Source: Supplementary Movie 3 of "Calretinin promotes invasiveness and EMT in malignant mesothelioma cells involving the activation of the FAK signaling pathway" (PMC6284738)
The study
The authors compare unmodified (wild-type, wt) human mesothelioma lines SPC111 and MSTO-211H with the same lines made to overexpress the calcium-binding protein calretinin by lentivirus, and test migration, invasion and signalling.

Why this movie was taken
It is one of four films of the invasion assay, this one most likely SPC111 wt. A confluent layer on a thin Matrigel coat (0.1 mg/ml) was scratched (nominally about 1 mm wide), then covered with denser Matrigel (1 mg/ml) that fills the gap. Single panel, greyscale transmitted-light view from an IncuCyte live-cell imager, with no fluorescent marker. Scans were every 2 h; the printed clock runs from day 0, 0:00 to day 3, 16:00 (88 h). Scale bar 300 µm.

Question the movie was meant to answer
Do cells at the scratch edges enter the matrix-filled gap, and if so, how and how far over time?

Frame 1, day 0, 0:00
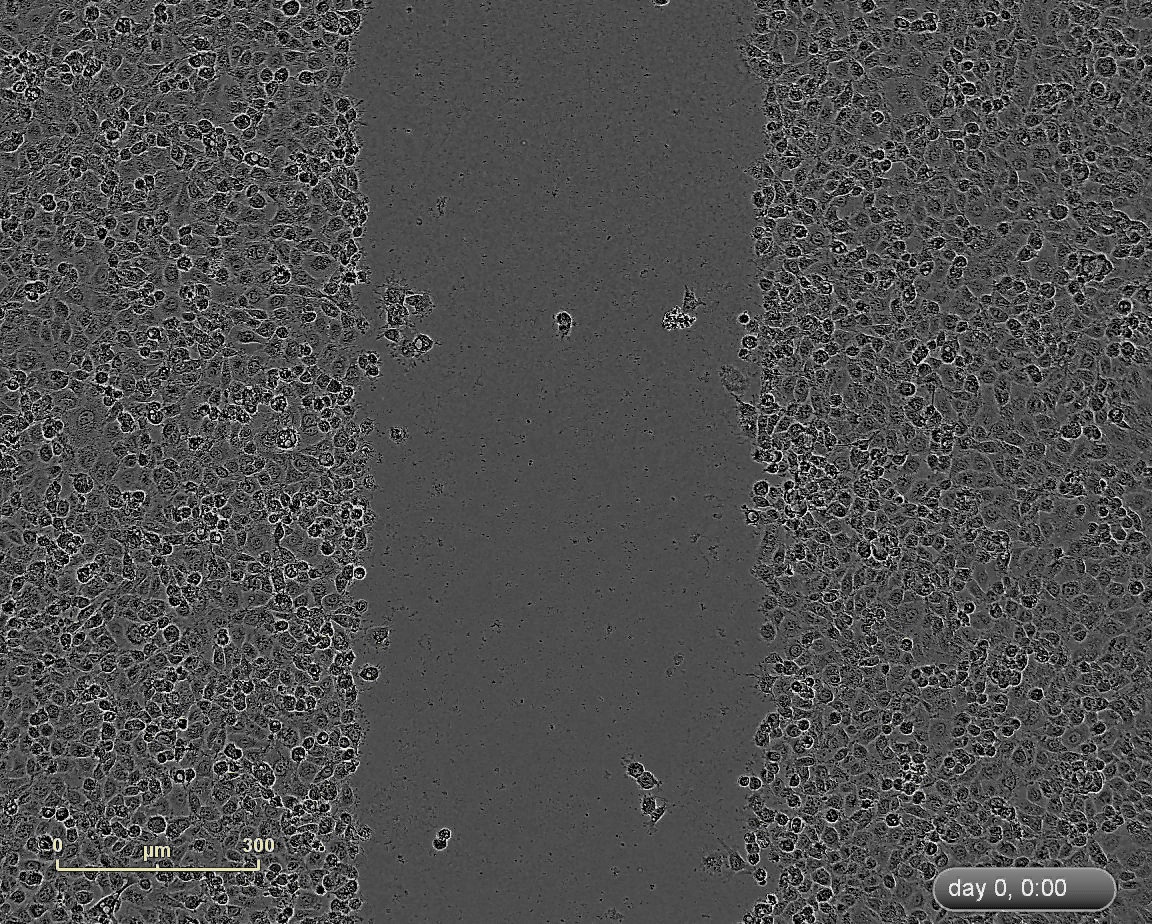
Malignant mesothelioma cells descend from the mesothelium, the flat lining of the pleura, and kill largely by spreading locally into surrounding tissue. Here they form a confluent sheet on thin Matrigel, a basement-membrane extract rich in laminin and collagen IV, and denser Matrigel now fills the scratch. In other systems, losing neighbours on one side releases contact inhibition, so edge cells polarise, extend Rac- and Arp2/3-driven protrusions, grip matrix through integrins and pull forward. Buried in gel they must also squeeze through it or cut it with proteases, so the assay asks whether they can invade, and whether as a cohesive front or as single cells. Calretinin, a calcium buffer, is the study's variable; this is probably the unmodified SPC111 line.

At time zero the sheet is dense, with flat polygonal cells, visible nuclei and many rounded cells on or among them, which could be mitotic, dying or loosely attached. Both margins are nearly straight, and the cells there are mostly compact, without long protrusions, so invasion has not visibly begun. The gap is about 570 µm wide between the sheets, and the few cells and clumps inside it were probably left behind by the scratch; they should not be counted later as invaders.

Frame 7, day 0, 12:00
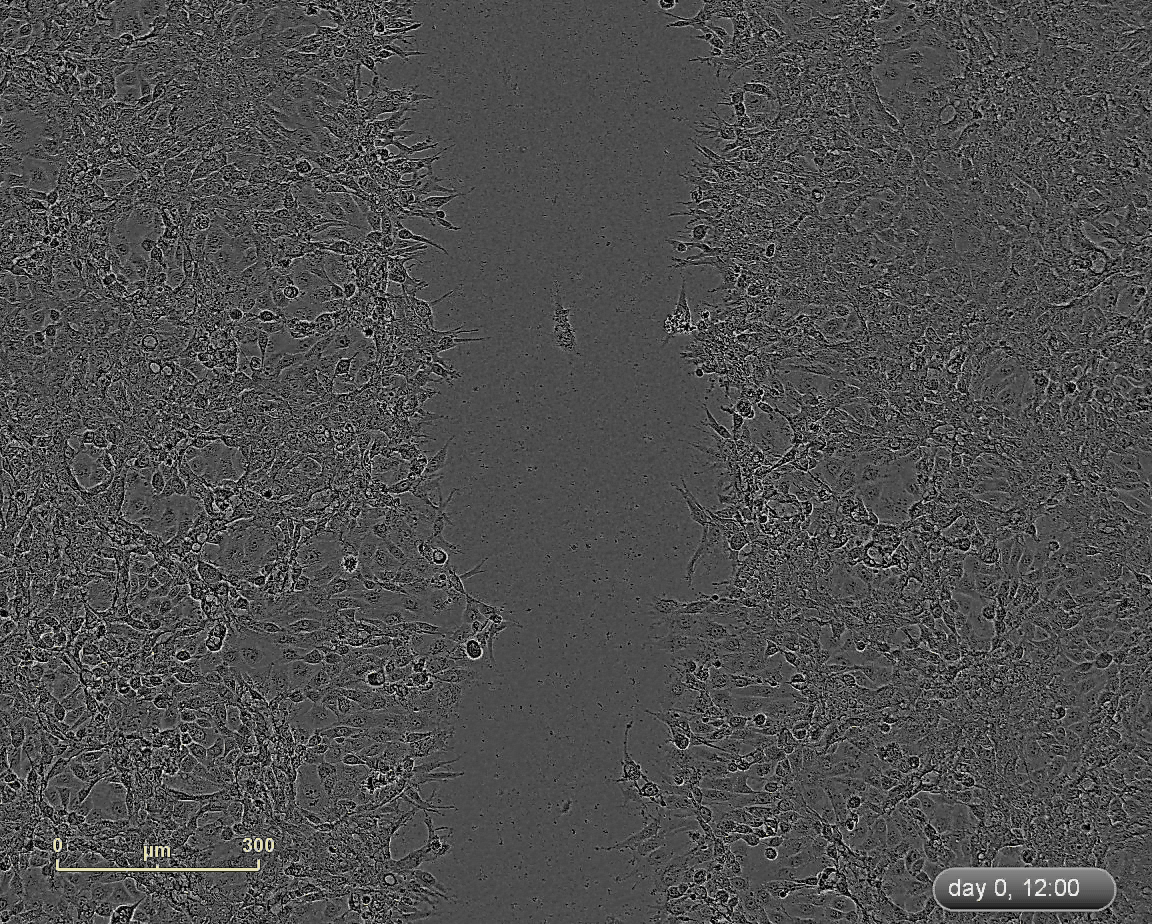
The edge cells have polarised and are moving into the matrix-filled gap from both sides, mostly as a connected front. Many are now spindle-shaped, with thin protrusions pointing into the gap, and no clearly detached invader runs ahead. Measured at the cell bodies, the gap has narrowed to roughly 385 µm, about 90 µm per side or 8 µm/h. Short spikes appear by 2–4 h and prominent leaders by about 6 h, so polarisation probably built up through actin assembly and integrin grip. This view cannot tell tunnelling through gel from crawling beneath it on the thin coat.

Many rounded cells flattened within 2–4 h, so they were probably still settling or recovering rather than dying or dividing. From about 4–6 h, cells behind the front gather into cords around flat islands, perhaps by pulling on matrix and each other. The sheet is also highly mobile throughout: its cell pattern rearranges almost completely between scans 2 h apart. Stranded cells also elongate; the mid-gap ones, a touching pair, stay almost in place, while the advancing sheets reach those nearer the margins.

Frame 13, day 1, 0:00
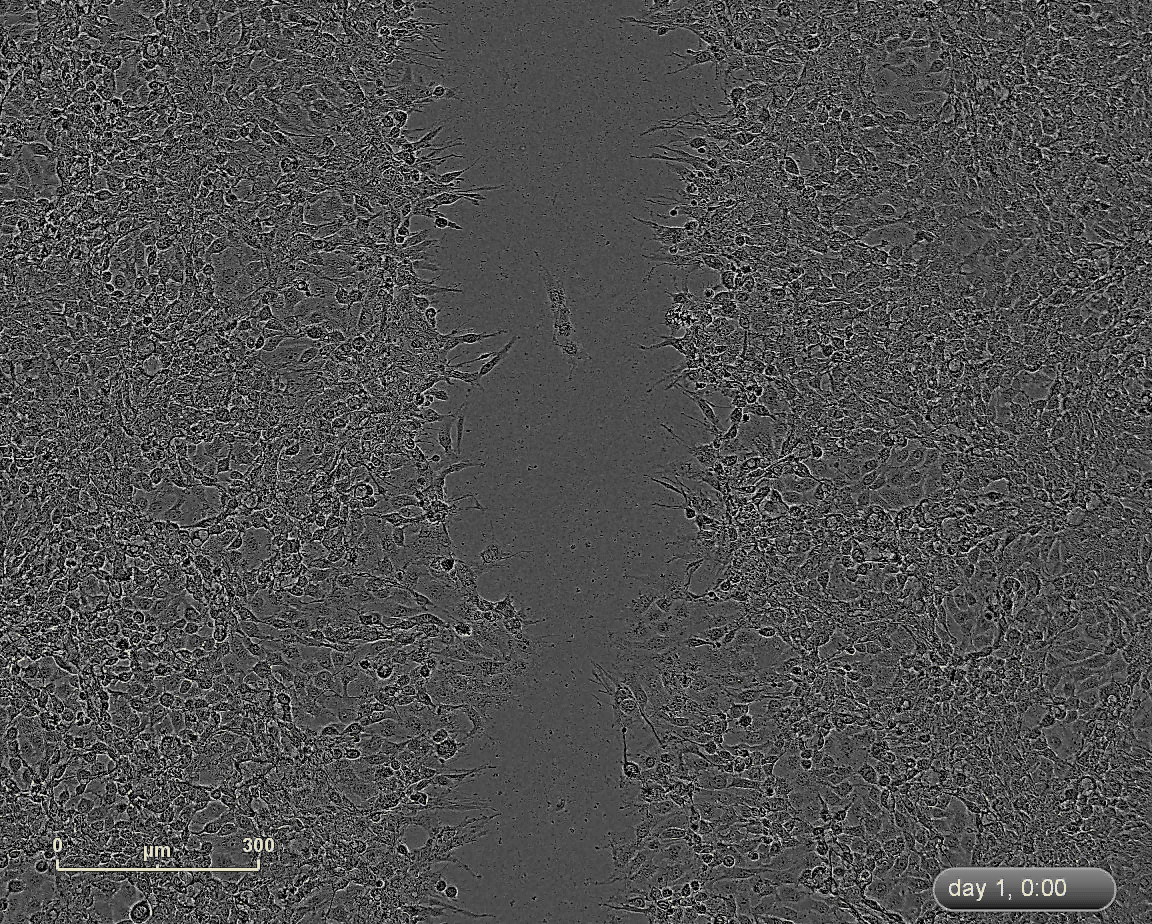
The invading front is still advancing from both sides, but more slowly and less evenly. The gap between cell bodies averages roughly 305 µm, about 40 µm gained per side in 12 h (3–4 µm/h), less than half the earlier pace. In the upper part, the margins gain less although edge cells keep thin protrusions pointing into the matrix; lower down, broad cohesive lobes have brought protrusion tips to about 150 µm apart. Protrusion therefore continues where cell bodies follow more slowly. Gel resistance, the slow transit of nuclei or the pull of attached neighbours could each explain this.

A few slender spindle cells at the left margin now keep little visible contact with the sheet, but none has crossed alone. The mid-gap pair stays put and elongates, and its lower cell probably divides: at 22 h two bright rounded cells sit where one flat cell lay at 20 h, and at day 1, 0:00 three flattened cells form the chain. These cells are therefore viable and cycling inside the gap, yet not migrating.

Behind the front, small cells crowd in and the flat islands shrink, so the cord pattern is partly transient. Proliferation or rearrangement could fill these spaces.

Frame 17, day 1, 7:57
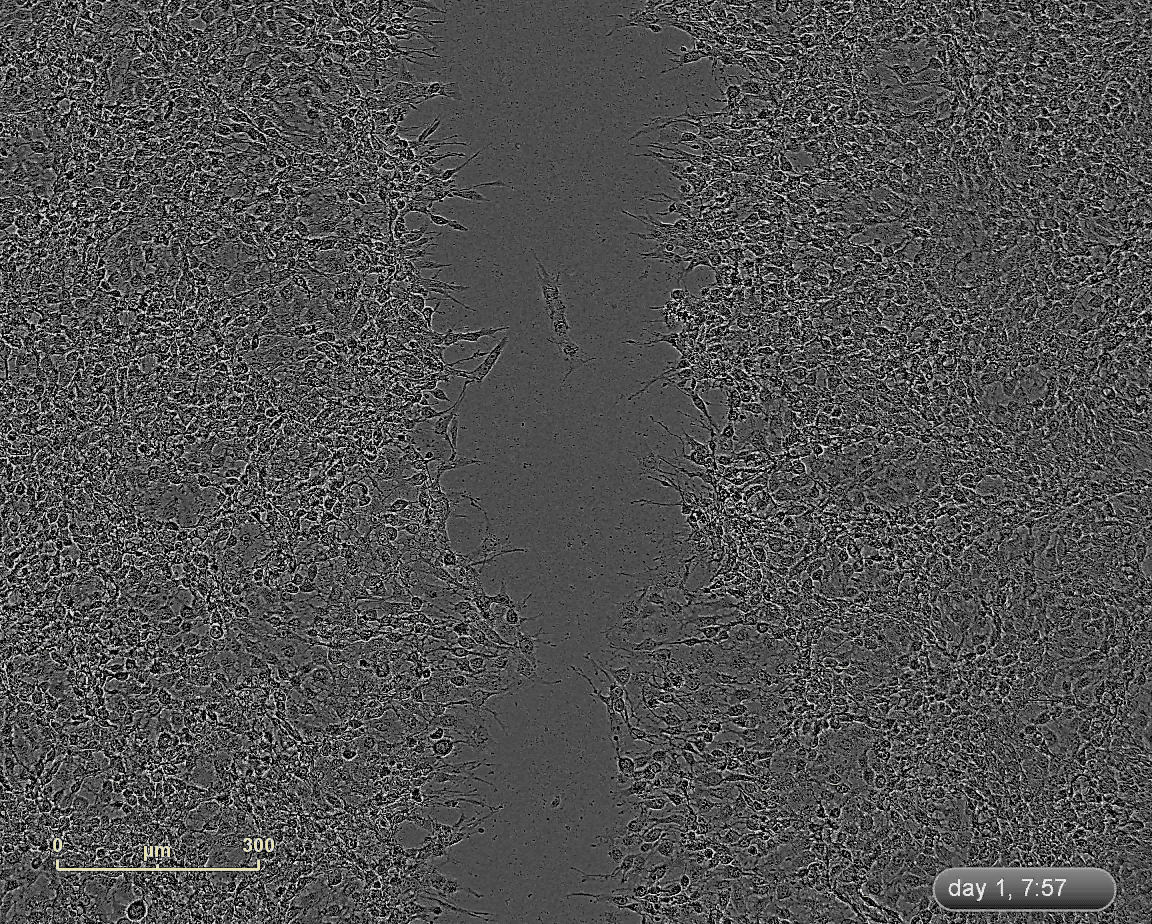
The front has almost stalled, and the sheet behind it is losing its mobility at the same time. Most of the margin gains only about 12 µm per side over these 8 h, with more in the lower part. In the first 20 h the sheet's cell pattern changed almost completely between scans; now much of it persists from one scan to the next, on both sides of the gap. Small cells still crowd in early in this interval and obscure most flat islands, so tighter packing could be jamming the layer. A general fall in motility, from cell condition or the covering gel, could explain it too. The stall is therefore probably not a problem at the leading edge alone.

Edge cells stay polarised and more active than the sheet. They keep changing their thin protrusions: several on the right margin reach further into the matrix while their bodies stay behind. The lower lobes now send fine processes close to each other, but I see no clear contact or bridge.

The slender cell at the left margin and the mid-gap cells also barely travel, though the lowest mid-gap cell, probably a new daughter, grows branched processes. Crowding and tethering by neighbours cannot hold back these isolated cells, which fits gel resistance, slow nuclear passage or a general loss of motility.

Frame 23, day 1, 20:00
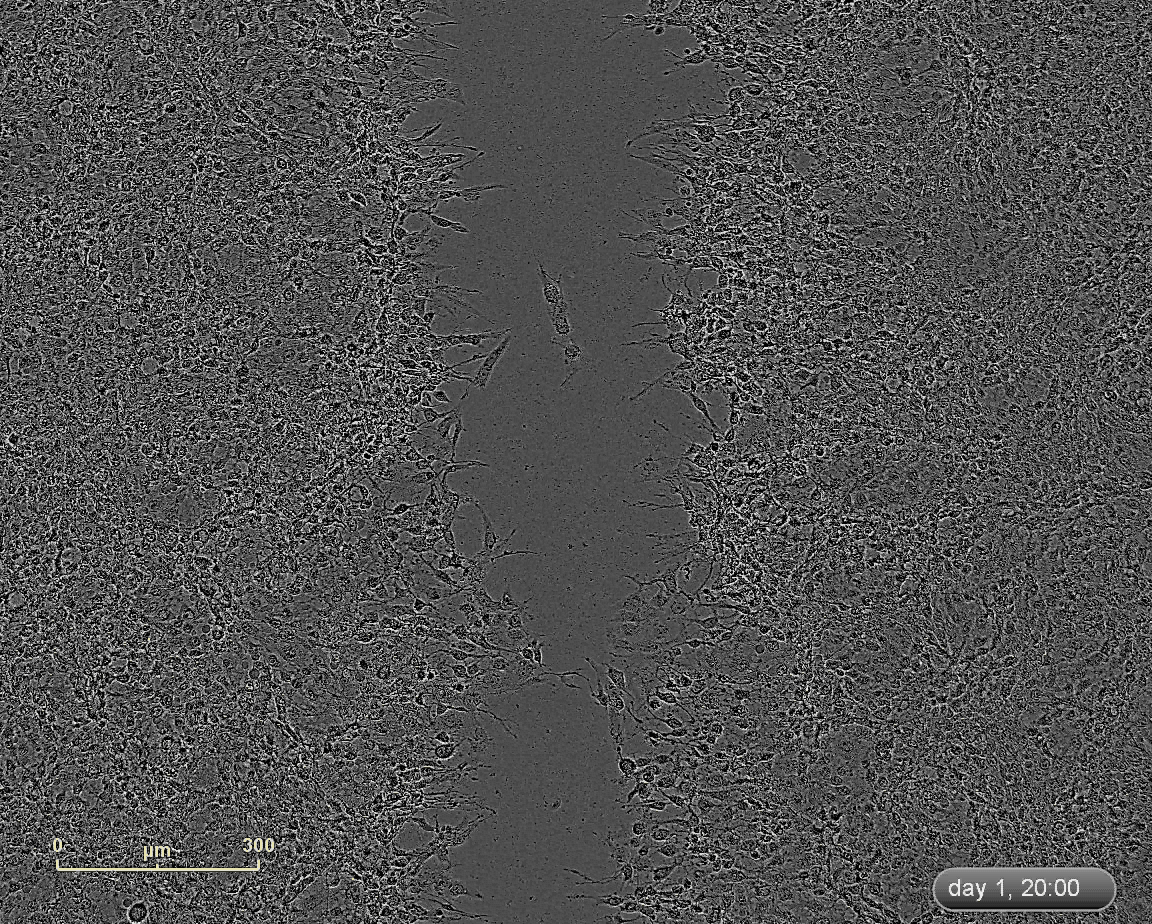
The front has now essentially stopped as a whole, and so has the sheet behind it. From about day 1, 10:00 most cells in the sheet can be recognised from scan to scan, and matched parts of the layer shift by no more than a micrometre or two over 4–12 h. What activity remains is mainly at the edge. Over these 12 h the margins gain less than 10 µm per side, although thin protrusions are still being remodelled. At the narrowest point, processes from the two lower lobes now meet or nearly meet, but no cell body has crossed, and overlap in different planes could mimic contact. Just above, on the left margin, elongated cells fill in around a small open pocket where mainly fine processes lay before, so bodies can still follow protrusions locally. That argues against a complete block to nuclear passage.

The slender left-margin cell and the mid-gap cells hardly travel; the lowest mid-gap cell's processes are now less branched, so that outgrowth led to no migration.

The sheet also becomes finer-textured and outlines fade, probably through tighter packing or layering, though focus could contribute. In other epithelia, crowding can jam a layer (PMC13663687), and that would cut the flow of cells toward the edge. It cannot explain why the isolated cells stay put, so matrix resistance or a general decline in motility remains likely.

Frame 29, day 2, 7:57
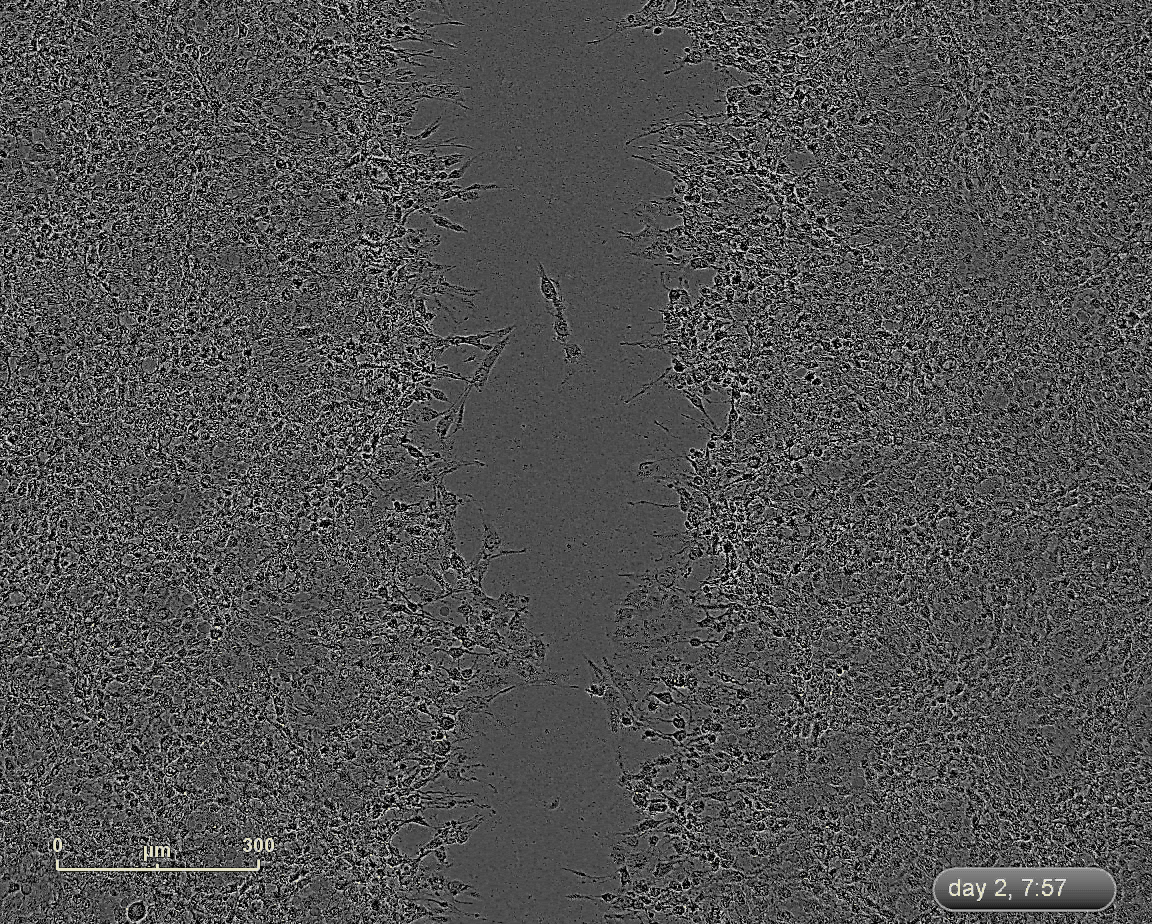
Invasion is now arrested at the level of the whole front, and the first signs of cell failure appear at its leading points. Over these 12 h neither margin makes a clear net gain, although many edge cells remain elongated and keep thin processes in the matrix. Those processes probably still grip it through integrins, but that grip is not being turned into sustained forward movement of cell bodies.

The near-contact between the two lower lobes has not matured into a bridge. It holds until about day 2, 0:00; by 2:00 the right-hand cell that faced the left lobe's process has collapsed into a dark, knobbly, rounded body. That fits a blebbing, dying cell, though without a death marker this stays probable only. The left process then withdraws and fades, leaving a fine strand. By 6:00 a large rounded cell just below on the right margin has also lost its outline, and its neighbours there draw back slightly.

The mid-gap cells stay in place and look slimmer, without new outgrowth. Behind the front, the dense sheet keeps almost the same cell pattern and neither flows toward the gap nor away from it. Matrix resistance and crowding remain plausible brakes, but declining cell condition, perhaps from nutrient supply, now has some visible support.

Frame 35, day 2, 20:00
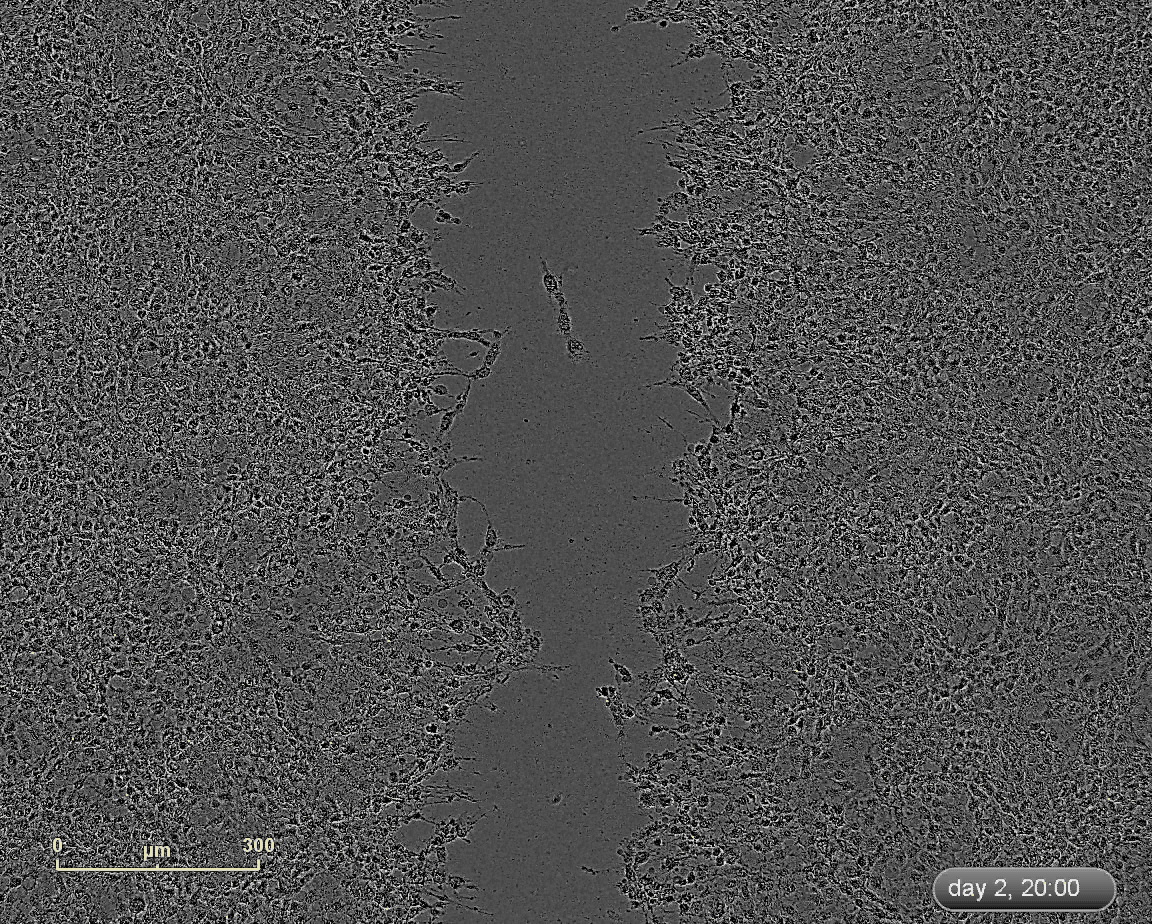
The front has moved from arrest to retraction, as edge cells draw in and the sheets themselves start to recoil. The clearest case is the right lower lobe: its thin, flat cells begin gathering into a cord along the free edge by about 10:00, pockets open behind it by 14:00, and between 14:00 and 18:00 the margin is pulled back by roughly 25–30 µm. The facing lobe also condenses into darker strands, though it keeps a short process at its tip. The fine strand between the lobes is gone, making real retraction more likely than a focus shift.

From about 14:00–16:00 the dense cell layers on both sides also begin to slide away from the gap as nearly rigid blocks, by a few micrometres so far and most strongly near the margins. The layers had shown no net shift for more than a day, so the balance between tension and adhesion has changed across the whole culture.

Elsewhere, many protrusions are shorter, the slender left-margin cell has lost its long, smooth spindle shape, and the mid-gap cells look more beaded. Residual actomyosin tension is probably overcoming integrin grip, through weaker adhesion or softened matrix. Because isolated cells change too, pulling by the sheet cannot be the whole cause; nutrient depletion or acidified medium could contribute. I see no widespread detachment, so widespread cell death is not established.

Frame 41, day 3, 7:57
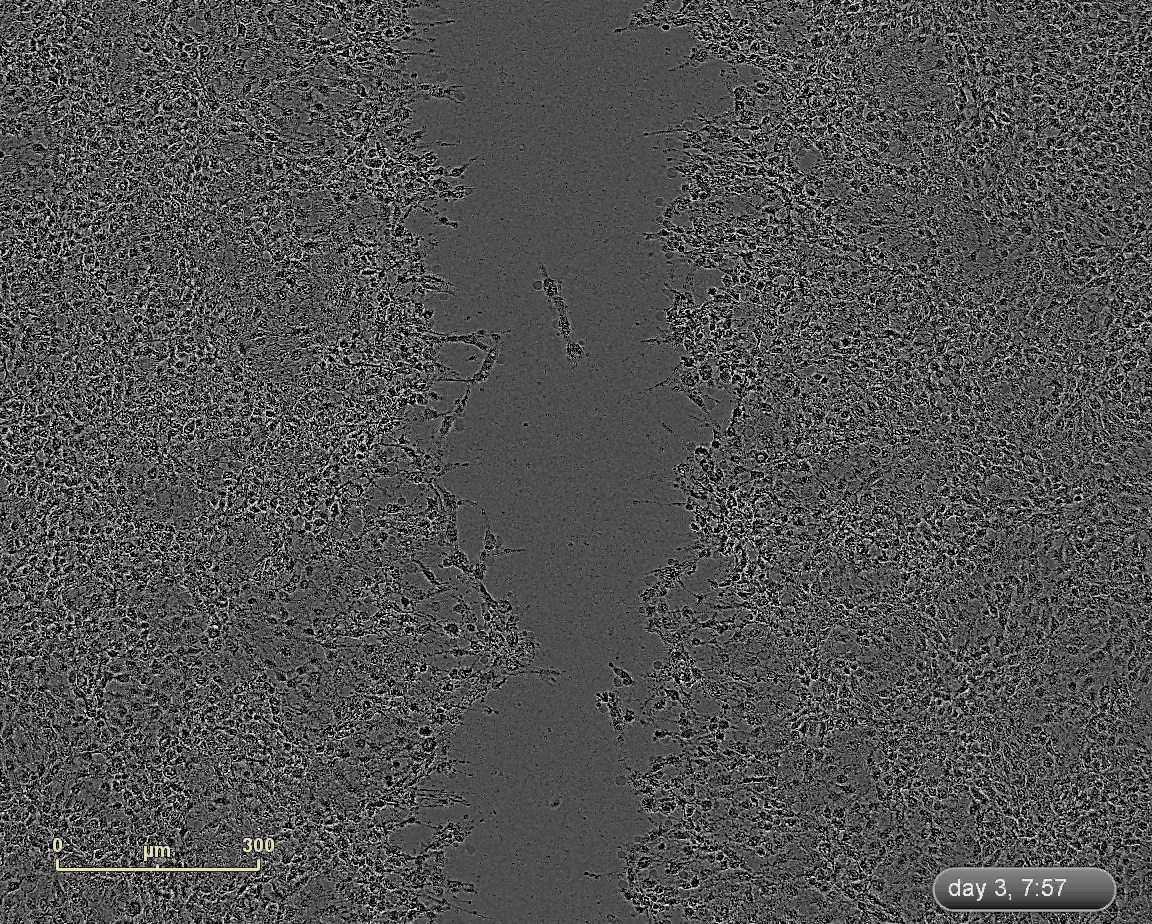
The edge cells have stopped not only invading but nearly all visible remodelling, while the sheets go on creeping away from the gap. Thin processes keep almost the same outlines over these 12 h, whereas they were reshaped while the front was stalling. Living protrusions normally turn over their actin within minutes, so this stillness suggests that the motility machinery has shut down while old adhesions, or entanglement in matrix, hold the processes in place.

The cell layers next to both margins slide back by about 6–8 µm, and the movement fades deeper in the sheet, so the layer is slowly compressing as a block rather than rearranging. The steady pace, well under 1 µm/h per side, fits release of stored tension or shrinkage of the layer better than renewed migration.

The mid-gap cells look thinner and grainier. From about day 2, 22:00 small round bodies appear on their surface and swell over several hours into pale, smooth spheres; similar ones sit along both margins. Their growth on cells makes large membrane blebs, as on swelling, dying cells, more likely than settled debris. Energy failure from exhausted or acidified medium is plausible, but without a viability marker death remains unproven. The earlier retraction now looks more like the start of this decline than a matrix effect. Because invasion stalled while edge protrusions were still active, this late decline cannot by itself explain the original arrest.

